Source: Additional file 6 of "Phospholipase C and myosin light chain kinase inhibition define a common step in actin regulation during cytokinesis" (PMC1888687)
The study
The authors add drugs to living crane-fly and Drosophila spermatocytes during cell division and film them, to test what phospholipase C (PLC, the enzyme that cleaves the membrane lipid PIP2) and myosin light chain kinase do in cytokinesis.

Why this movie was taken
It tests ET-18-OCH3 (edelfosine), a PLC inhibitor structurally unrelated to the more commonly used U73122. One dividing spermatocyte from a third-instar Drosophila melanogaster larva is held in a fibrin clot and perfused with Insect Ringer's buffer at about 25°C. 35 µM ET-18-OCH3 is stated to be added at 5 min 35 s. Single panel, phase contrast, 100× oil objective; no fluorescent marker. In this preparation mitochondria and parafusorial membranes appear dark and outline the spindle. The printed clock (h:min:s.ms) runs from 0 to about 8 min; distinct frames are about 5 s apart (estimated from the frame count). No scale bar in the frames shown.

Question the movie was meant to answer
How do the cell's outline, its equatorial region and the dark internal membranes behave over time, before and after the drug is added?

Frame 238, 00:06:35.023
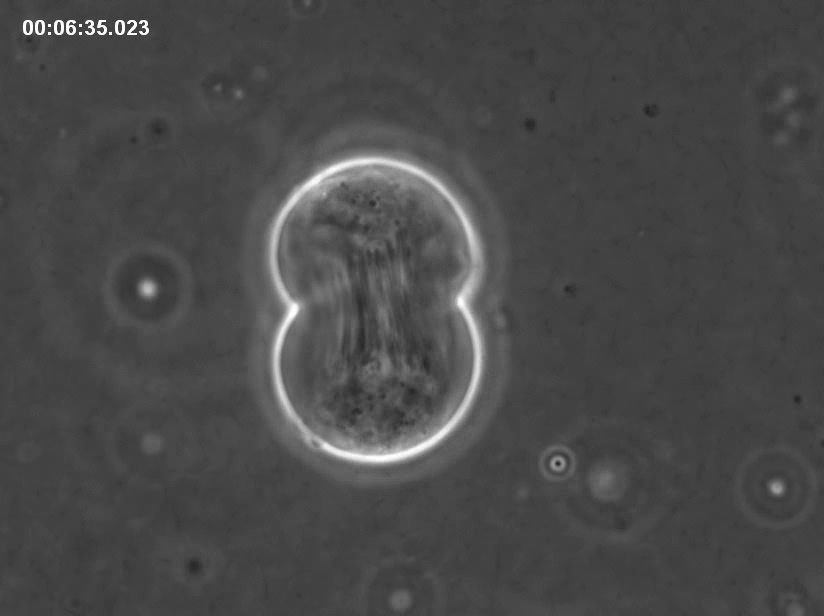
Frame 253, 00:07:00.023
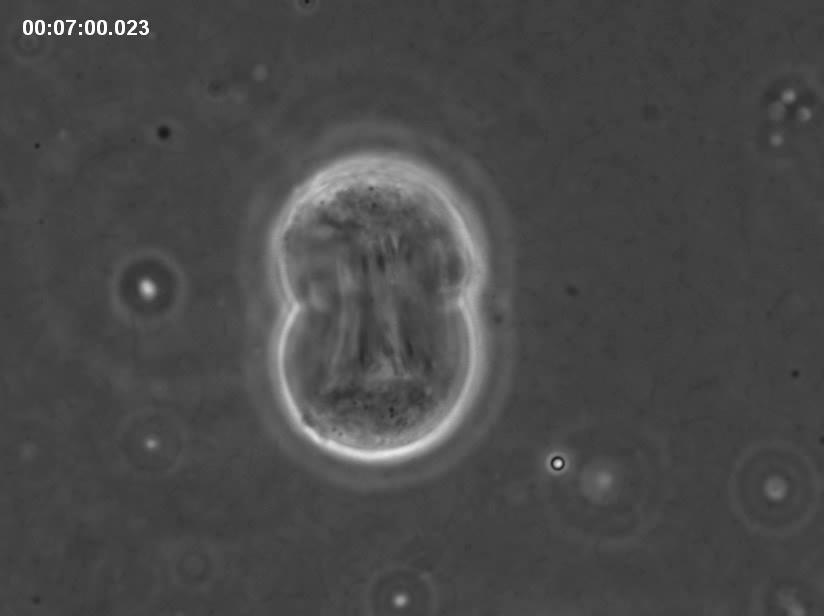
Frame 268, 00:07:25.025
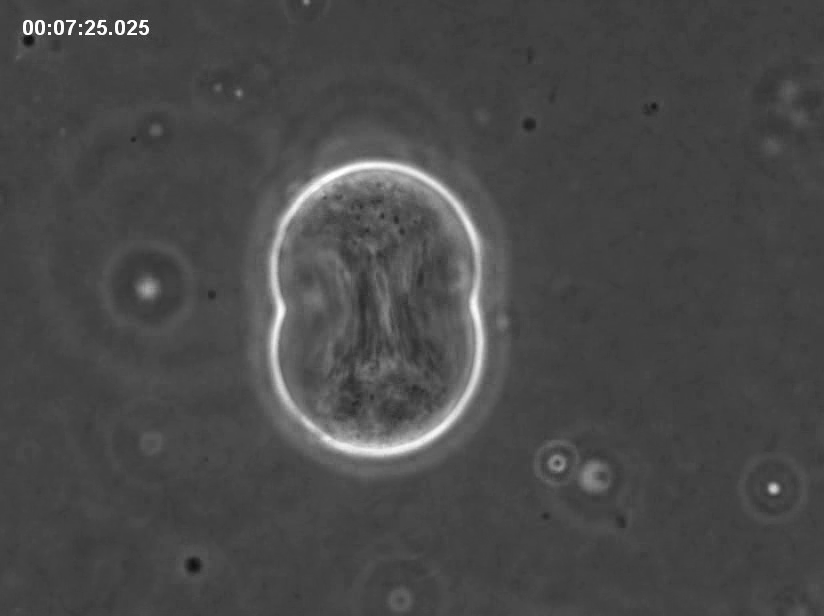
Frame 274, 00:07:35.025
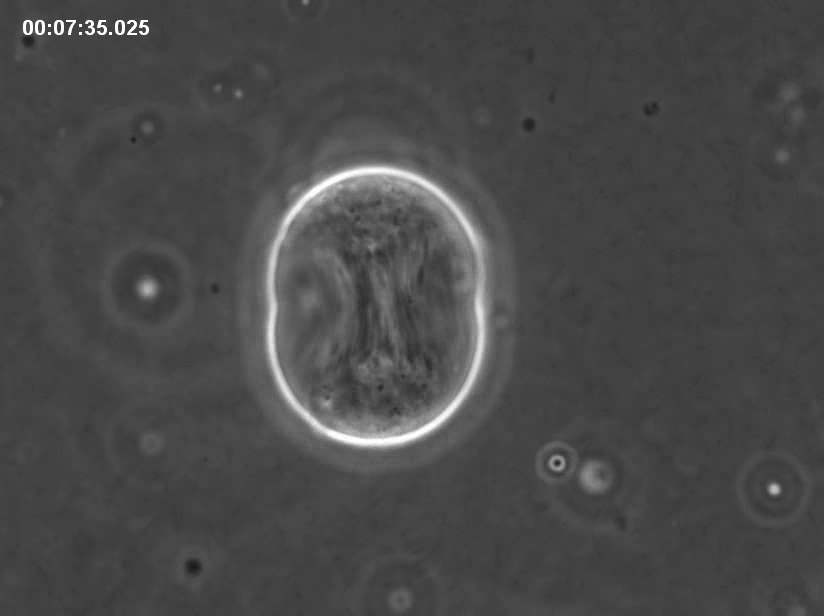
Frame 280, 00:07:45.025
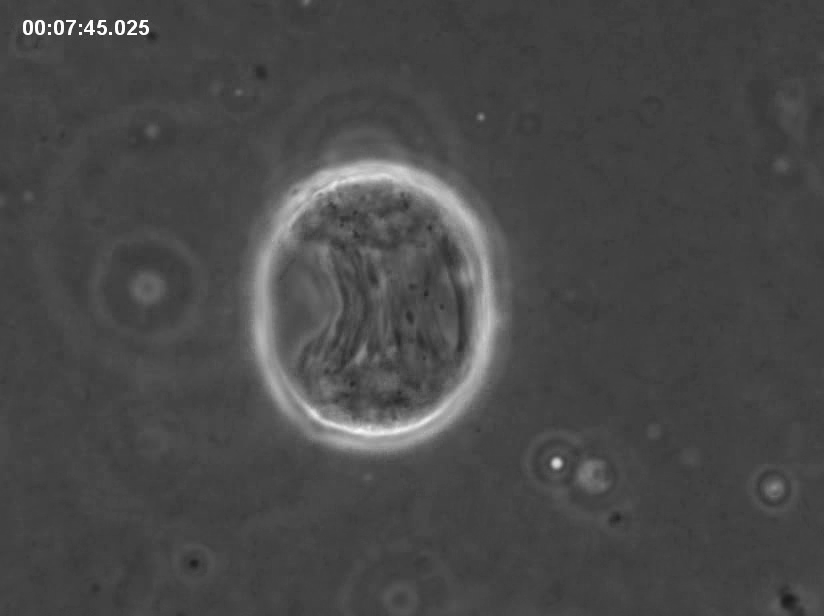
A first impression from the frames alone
Strands bend more as the furrow disappears, on one side only, to a pointed apex near the old furrow level. Frames: in similar deep planes the strands on this side are straight at 4:40 and 5:30, but strongly bowed at 7:45 and nearly kinked at 8:00, around a clear zone. Strands on the opposite side stay along the cortex and curve outward, so both sides lean the same way. Existing ring pressure should push both sides inward and ease as the furrow opens. Inference A: the spindle and its membrane sheath buckle together as the poles approach. The late shortening, roughly a tenth by eye, could produce a bend this large, although bending began before most of it. Inference B: a detached remnant pulls or presses on one side. Inference C: displaced clear cytoplasm pools in an off-centre cell.

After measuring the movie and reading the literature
Inner strands stay pinched as furrow reopens
When a drug makes the furrow of this dividing fly sperm-precursor cell open up again, the dark membrane strands on one side of the cell's interior do not relax with it but end up sharply bent inward, near where the furrow had been.

First, what could not be shown. No single strand can be followed from straight to kinked, because the deep plane is missing between frames 208 and 280; buckling is therefore not excluded; nothing here is labelled, so whatever holds the strands is unknown.

The bow itself is real in this cell. In comparable deep planes the free edge of the left bundle has a sag of 3-5 px before edelfosine and 23-27 px in three of four late frames. The right bundle stays along the cortex. The apex is at rows 303-314, near the old furrow at 297-307. In the shallow plane the left edge bows less, 5 px at 223-229 and 9-15 px later, without a reliable steady rise.

Is it buckling as the poles approach? The cell shortens by 14-20% and the strand zone shortens as well, from about 109 px to 77-96. My earlier chord measure was fixed by hand-placed ends and is withdrawn as evidence. But the core strand stays straight through an 11% shortening, and left strands were already bowed before most of it. Buckling may add to the bend; I give it 0.2 as the sole cause.

The pattern extends to other cells. An inward kink persists or grows in 3 of 4 regression movies: this one, U73122 in Drosophila (S4, sag 16 to 46 px) and edelfosine in crane-fly (S5). S4 begins with opposed apices, a pinch, and a bright point stays on the strand apex after the outline rounds; later one side dominates. ML-7 shows no measurable increase. Neither of the 2 non-regression movies shows the bow by eye.

The source paper anticipates this: under U73122 mitochondria and parafusorial membranes 'remained constricted as the plasma membrane regressed', and Figure 3B pictures this bow without comment. Equatorial actin and phospho-myosin are lost, and Figure 6C', in crane-fly, shows smooth tubulin arcs, which count against a strong remnant. In COPII-depleted spermatocytes, rings leave one side of the membrane as the furrow regresses, a precedent for asymmetric release only.

I conclude that this is an edelfosine example of a known effect: a sheath pinched during cleavage stays pinched when the cortex lets go (0.55). The one-sidedness may simply reflect that the left strands lay off the cortex from the start. A one-sided attached remnant has about 0.15. Labelled tubulin, anillin and septin followed in three dimensions would decide.

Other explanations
(A) Buckling as the poles approach. For: cell length falls 14-20% and strand-zone length from about 109 to 77-96 px, easily enough for this sag; the right bundle bulges outward. Against: the shallow-plane core strand stays straight through an 11% shortening; left edge sag was already 9-12 px at 238-265, before most shortening; S4 starts with opposed inward apices. The direct test (following one strand's contour length) cannot be done with these focus jumps. 0.2 alone; a contribution is likely. 
(B) Furrow or ring remnant on one side, a special case of the favoured account. For: S4 bright cusp; bright blob in the S6 clear zone at x 306-317, frames 259-277; one-sided ring loss in COPII-depleted spermatocytes. Against: no label, equatorial actin and phospho-myosin lost, blob may be defocused furrow. 0.2. 
(C) Clear cytoplasm pooling and pushing. For: clear zone inside the bow. Against: no reason for an apex at furrow level. 0.1. 
(D) Different, already curved strands brought in by focus. For: plane jump at 280 and no deep frame from 208 to 280. Against: a smaller left bow exists in shallow frames 238-277, and S4's kink deepens over about 17 min. 0.15 for the size of the change. 
(E) One-sidedness is starting geometry: left strands lay off the cortex from the start. Not excluded, likely.

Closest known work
Nearest: PMC1888687 (source, opened), same strands staying constricted after regression under U73122; its Fig 3B pictures this very bow. Left as new: a written and measured ET-18-OCH3 example and its one-sidedness in the plane filmed. PMC11050551 (opened in part): Sar1-depleted Drosophila spermatocytes, furrow regresses as contractile and anillin-septin rings come off the membrane on one side; differs in genetic cause, labelled rings, no strand shape in the passages read. PMC8870657 (passages read): review, mitochondria outside parafusorial membranes. PMC3758542 (not opened, abstract opening only): Syndapin couples ring and membrane. Ref 10 of the source (2005) was not read and may describe the constriction further.

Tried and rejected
Chord length as a test against buckling: rejected, since its ends were hand-placed at nearly fixed rows; the texture measure shows shortening instead. Steady bow growth at 259-277: not measured. Unanchored dark-ridge path: jagged. Automatic bright edge: trusted only at 169, 199, 289. Bead drift: about 10 px left by peak, centroid spoiled by defocus. NEM traces hooked into other structures. ML-7: no rise. Blob as a proven remnant: cannot be shown in phase contrast.

